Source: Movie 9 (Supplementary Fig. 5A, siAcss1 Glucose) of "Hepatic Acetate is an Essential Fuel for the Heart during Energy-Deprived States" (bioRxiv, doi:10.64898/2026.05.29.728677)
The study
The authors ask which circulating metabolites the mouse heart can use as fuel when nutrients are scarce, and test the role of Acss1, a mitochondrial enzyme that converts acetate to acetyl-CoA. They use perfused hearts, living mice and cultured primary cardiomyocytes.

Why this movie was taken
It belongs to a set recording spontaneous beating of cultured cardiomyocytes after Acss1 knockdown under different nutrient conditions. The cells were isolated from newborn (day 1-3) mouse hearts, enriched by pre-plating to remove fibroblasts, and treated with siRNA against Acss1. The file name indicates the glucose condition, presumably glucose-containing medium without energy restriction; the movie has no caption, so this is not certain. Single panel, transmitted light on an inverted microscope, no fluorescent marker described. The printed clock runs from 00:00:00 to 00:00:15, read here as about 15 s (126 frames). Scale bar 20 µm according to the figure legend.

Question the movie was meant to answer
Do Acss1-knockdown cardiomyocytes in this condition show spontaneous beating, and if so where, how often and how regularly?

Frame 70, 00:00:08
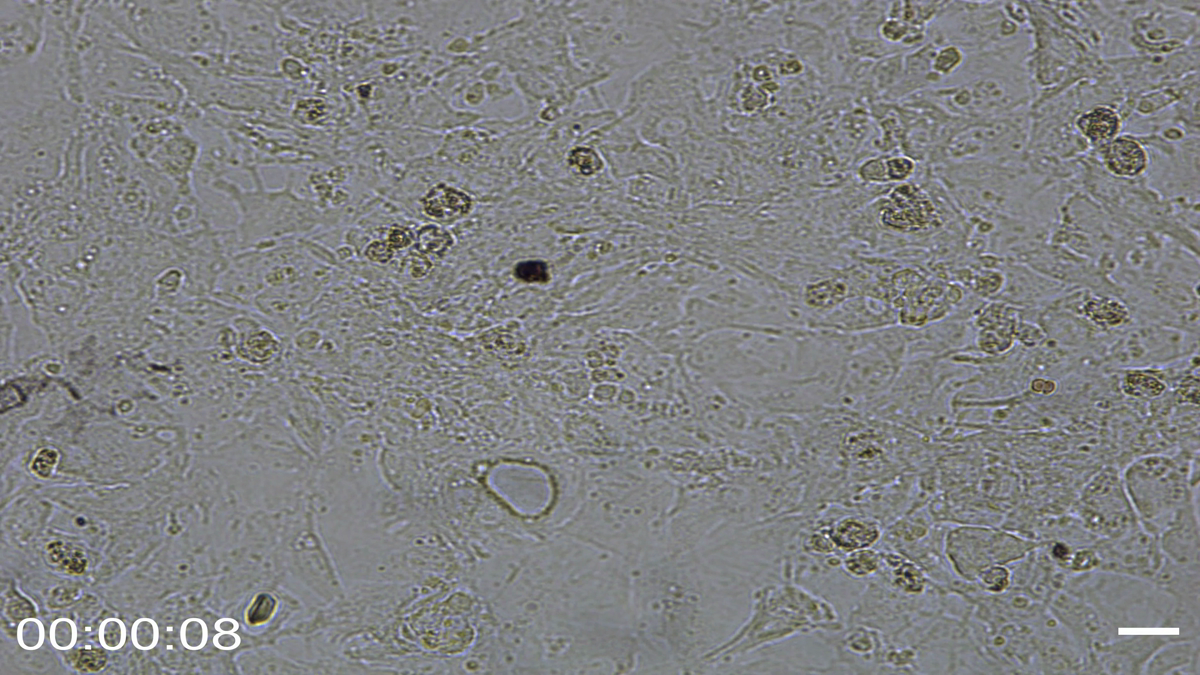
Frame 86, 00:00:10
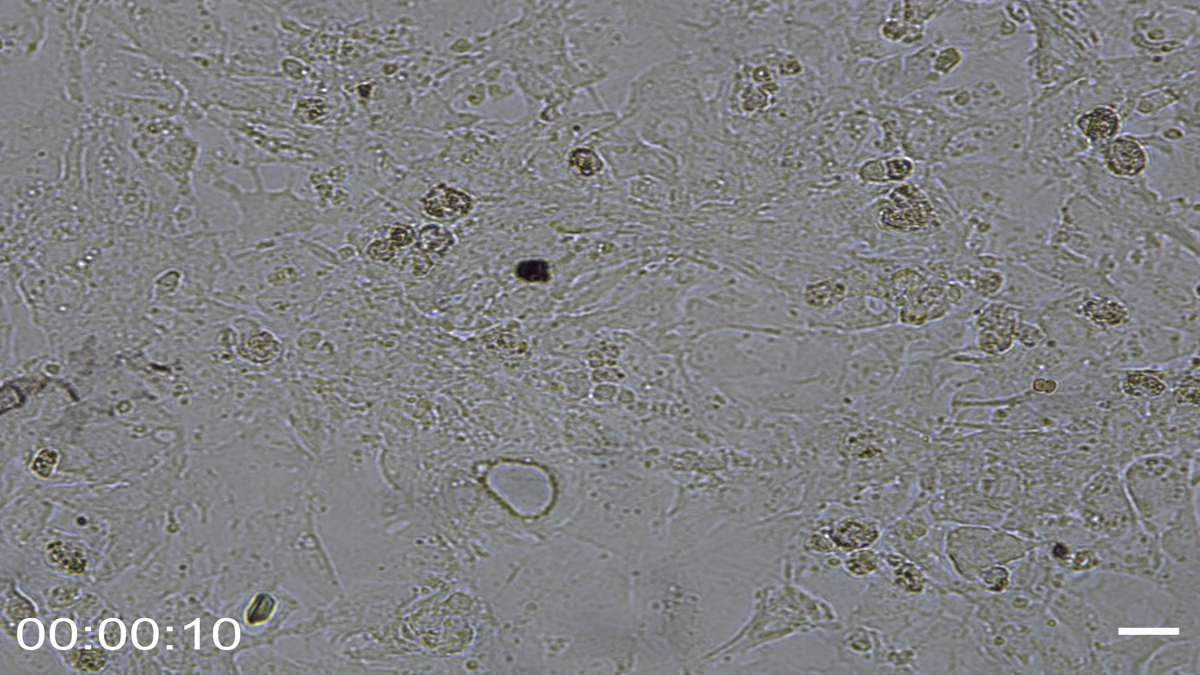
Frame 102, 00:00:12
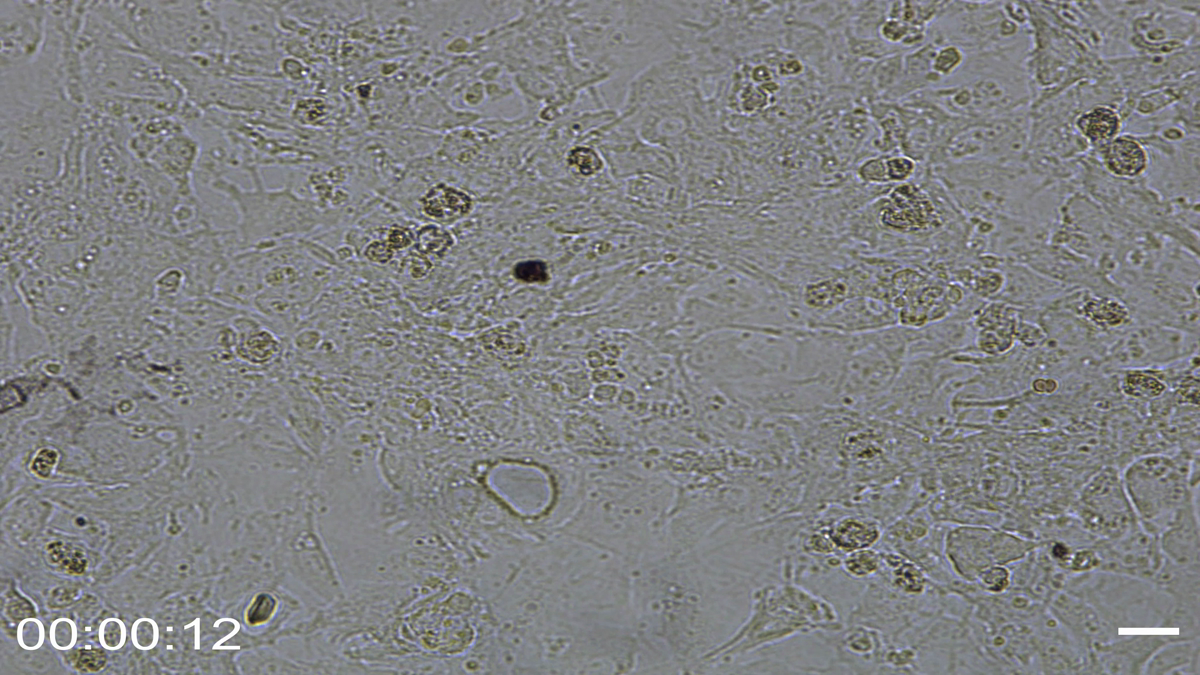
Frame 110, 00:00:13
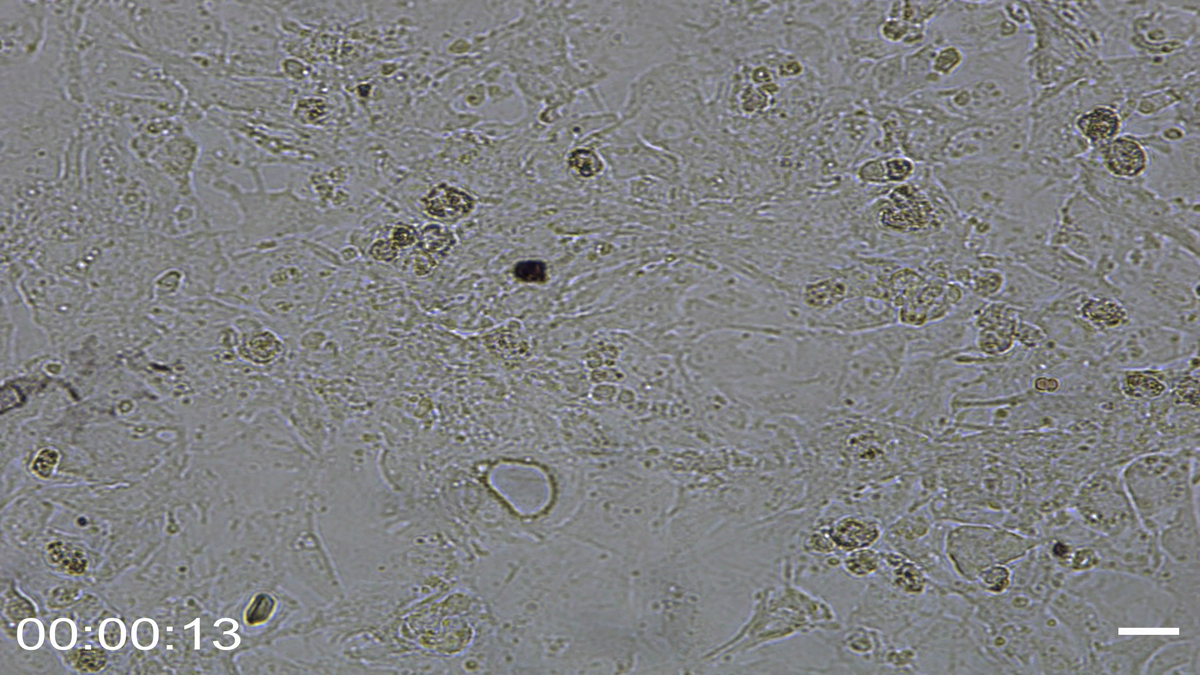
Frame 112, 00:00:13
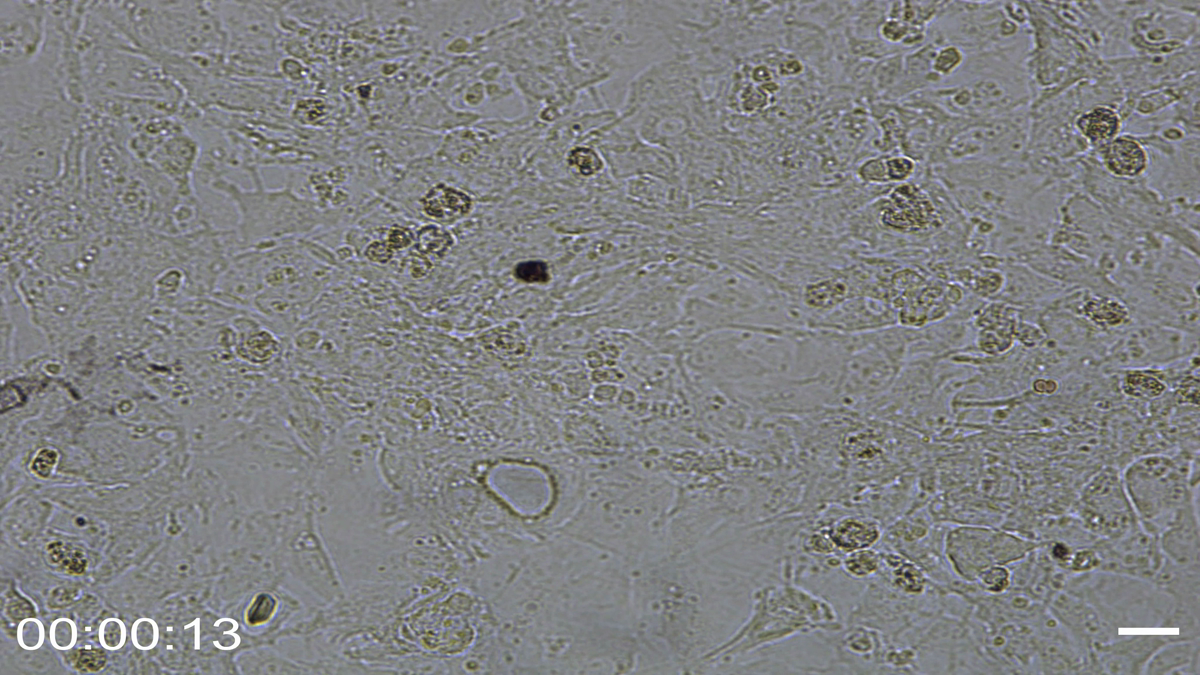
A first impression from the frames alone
The uneven rhythm may be hidden paired beating: short and long intervals alternate from about 7 s to the end. The notes call the rhythm uneven and without a fixed pattern. Their own intervals from 6.9 s onward are about 0.55, 0.8, 0.5, 0.9, 0.6, 0.8, 0.5, 0.9, 0.7, 0.75, 0.5 and 0.7 s, which alternate short and long throughout. Most short-plus-long pairs sum to about 1.4 s, steadier than the single intervals. The first beats, spaced about 0.5 to 0.6 s, do not alternate, so the layer may switch from a simple fast rhythm to a grouped one. Inference: a source firing about every 0.47 s with every third impulse blocked (3:2 conduction) would give intervals near 0.5 and 0.9 s. Two coupled pacemakers, a re-entrant echo beat or an afterdepolarisation after each beat could also give pairs. This would turn 'irregular' into a specific conduction or triggering fault. Cautions: twelve intervals in random order would alternate fully only about 1% of the time, but the window was chosen after looking. Frames 0.12 s apart add timing error that itself favours alternation. The 0.7/0.75 pair is within that error, and the notes' timing of the beats near 12.6 and 13 s is not fully consistent.

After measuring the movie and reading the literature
Irregular heart-cell beats may come in pairs
In one 15-second film of heart cells with reduced Acss1, the gaps between beats go short-long-short-long for several seconds, but the run is too brief to tell a paired rhythm from ordinary irregular beating.

What could not be tested comes first. This is one film of 21 beats, there is no second film of the same condition, and the four beating comparison films run so near the frame-rate limit that rounding alone makes their intervals alternate. No claim about Acss1 or controls can be made, and no voltage or calcium was recorded.

The sheet beats as a whole: motion tends to begin a fraction of a frame earlier at the lower left and bottom and reach the upper right later, and one repeated response explains 91% of the motion. From the beat at frame 57 the twelve pooled intervals alternate short and long, averaging 0.58 and 0.79 s. The clock is even, frames are not repeated, and a regular rhythm rounded to frames cannot make swings this large. But full alternation appears in only four of seven regions; in three it breaks or ties at the .70/.74 s pair, and only nine intervals alternate by clear steps.

Whether this is a rhythm or luck is open. The eight earlier intervals do not alternate, and over the whole film the serial correlation is -0.21 (p=0.25). When the choice of window is allowed for, the longest run gives p 0.02 pooled but 0.11-0.14 in three regions, clear steps give 0.03-0.07, and the strongest correlation in any twelve-interval window about 0.1.

The proposed mechanism, a source firing every 0.47 s with each third impulse blocked, is not supported. The best grid is indeed near 0.48 s, but only one of four tests beats shuffled intervals. No pause shows the missing beat; only small twitches at shifting places occur. They could be local calcium release, but nothing ties them to the next beat. One of four measures has beats crossing more slowly after short gaps, uncorrected. A source outside the field remains possible.

The paper reports mean rate only (Figure S5B). A by-product may be more useful: it plots about 225 beats/min for this condition, while this field beats at about 88/min by its clock; the control-siRNA glucose film gives about 202 against about 235. Field variation, missed beats or a wrong clock could explain it. An ECG of an Acss1-knockdown heart without glucose (Figure 3G) is also uneven, but is a different preparation.

Irregular beating from several foci is known in neonatal monolayers (PMC4452796), and coupled foci with delay can pair beats (PMC12900431). Minutes of recording at 100 frames/s with calcium dye, in control and knockdown wells, would settle it.

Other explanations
(1) Grouped rhythm of any cause, about 25%. For: run statistic above. 3:2 block specifically: best lattice period about 4.0 frames (0.48 s), as the first reader predicted; one search on all beats gave p=0.04. Against: that did not hold in the window (p=0.31) or in a wider search (p=0.34 and 0.94); in the pauses after the first beat rest frames move at most about 6% of blocks against 28-65% at beat frames and project at most 0.07 on the mean beat (frame 1 is 24%, before any beat and probably a start effect). A blocked source outside the field was not testable. (2) Two foci or slowed conduction after short gaps: bottom leads upper right by 0.59 frame after short and 0.36 after long gaps (p=0.02, uncorrected, 1 of 4 pairs; the other three p=0.07, 0.43, 0.82). (3) Triggered second beats: weak local motions at shifting places in pauses (frames 29, 40, 48-50, 64-65, 77, 89, 100), mostly 3-5 frames after a beat. Their link to the next beat was not tested. (4) Frame rounding of a regular rhythm: excluded if the printed clock is right. (5) Missed beats of a faster source, about 10%: a period near 2.3 frames (about 218/min, near the plotted rate) would give gaps of 2 or 3 cycles, but intervals of 5.3-6.15 frames do not fit and the lattice is not significant.

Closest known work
Nearest opened: PMC4452796 (by keyword), neonatal rat cardiomyocyte monolayers on video, irregular interbeat period (median SD 0.19-0.29 s), several activation sites, re-entry. Same: irregular spontaneous monolayer beating. Differs: no keyword hit for alternating, paired or bigeminal intervals. PMC5943481 (opened by keyword): neonatal rat monolayers under bisphenol A, more beat-rate variability, skipped beats, calcium alternans; differs in drug and in amplitude rather than interval alternation. PMC12900431 (opened by keyword): phase resetting and modulated parasystole with delay produce bigeminy, stem-cell spheroids and patient ECG; a candidate mechanism. PMC8178324 (opened by keyword): interval variability in mouse primary single cells and clusters; no alternation found. PMC4722014 (abstract only): regularly irregular rhythm from Wenckebach block in a patient. Left as new: only the short alternating run in one siAcss1 glucose movie.

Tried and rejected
Hidden fast focus by regional components (NMF): none, one beat train with phase offsets. Lattice fits for 3:2 or 2:1/3:1 block: not better than shuffled except one of four tests at p=0.04. Blocked beats in the pauses: only small scattered motions. Different activation lead after short and long gaps: 1 of 4 pairs, uncorrected. Region-by-region alternation: failed in 3 of 7. First attempts on the other movies failed, redone in a check. Movies 2, 3, 5, 7 and 10 not opened (limit of five). Minutes-long or faster recording, calcium or voltage dye and matched control: not available.

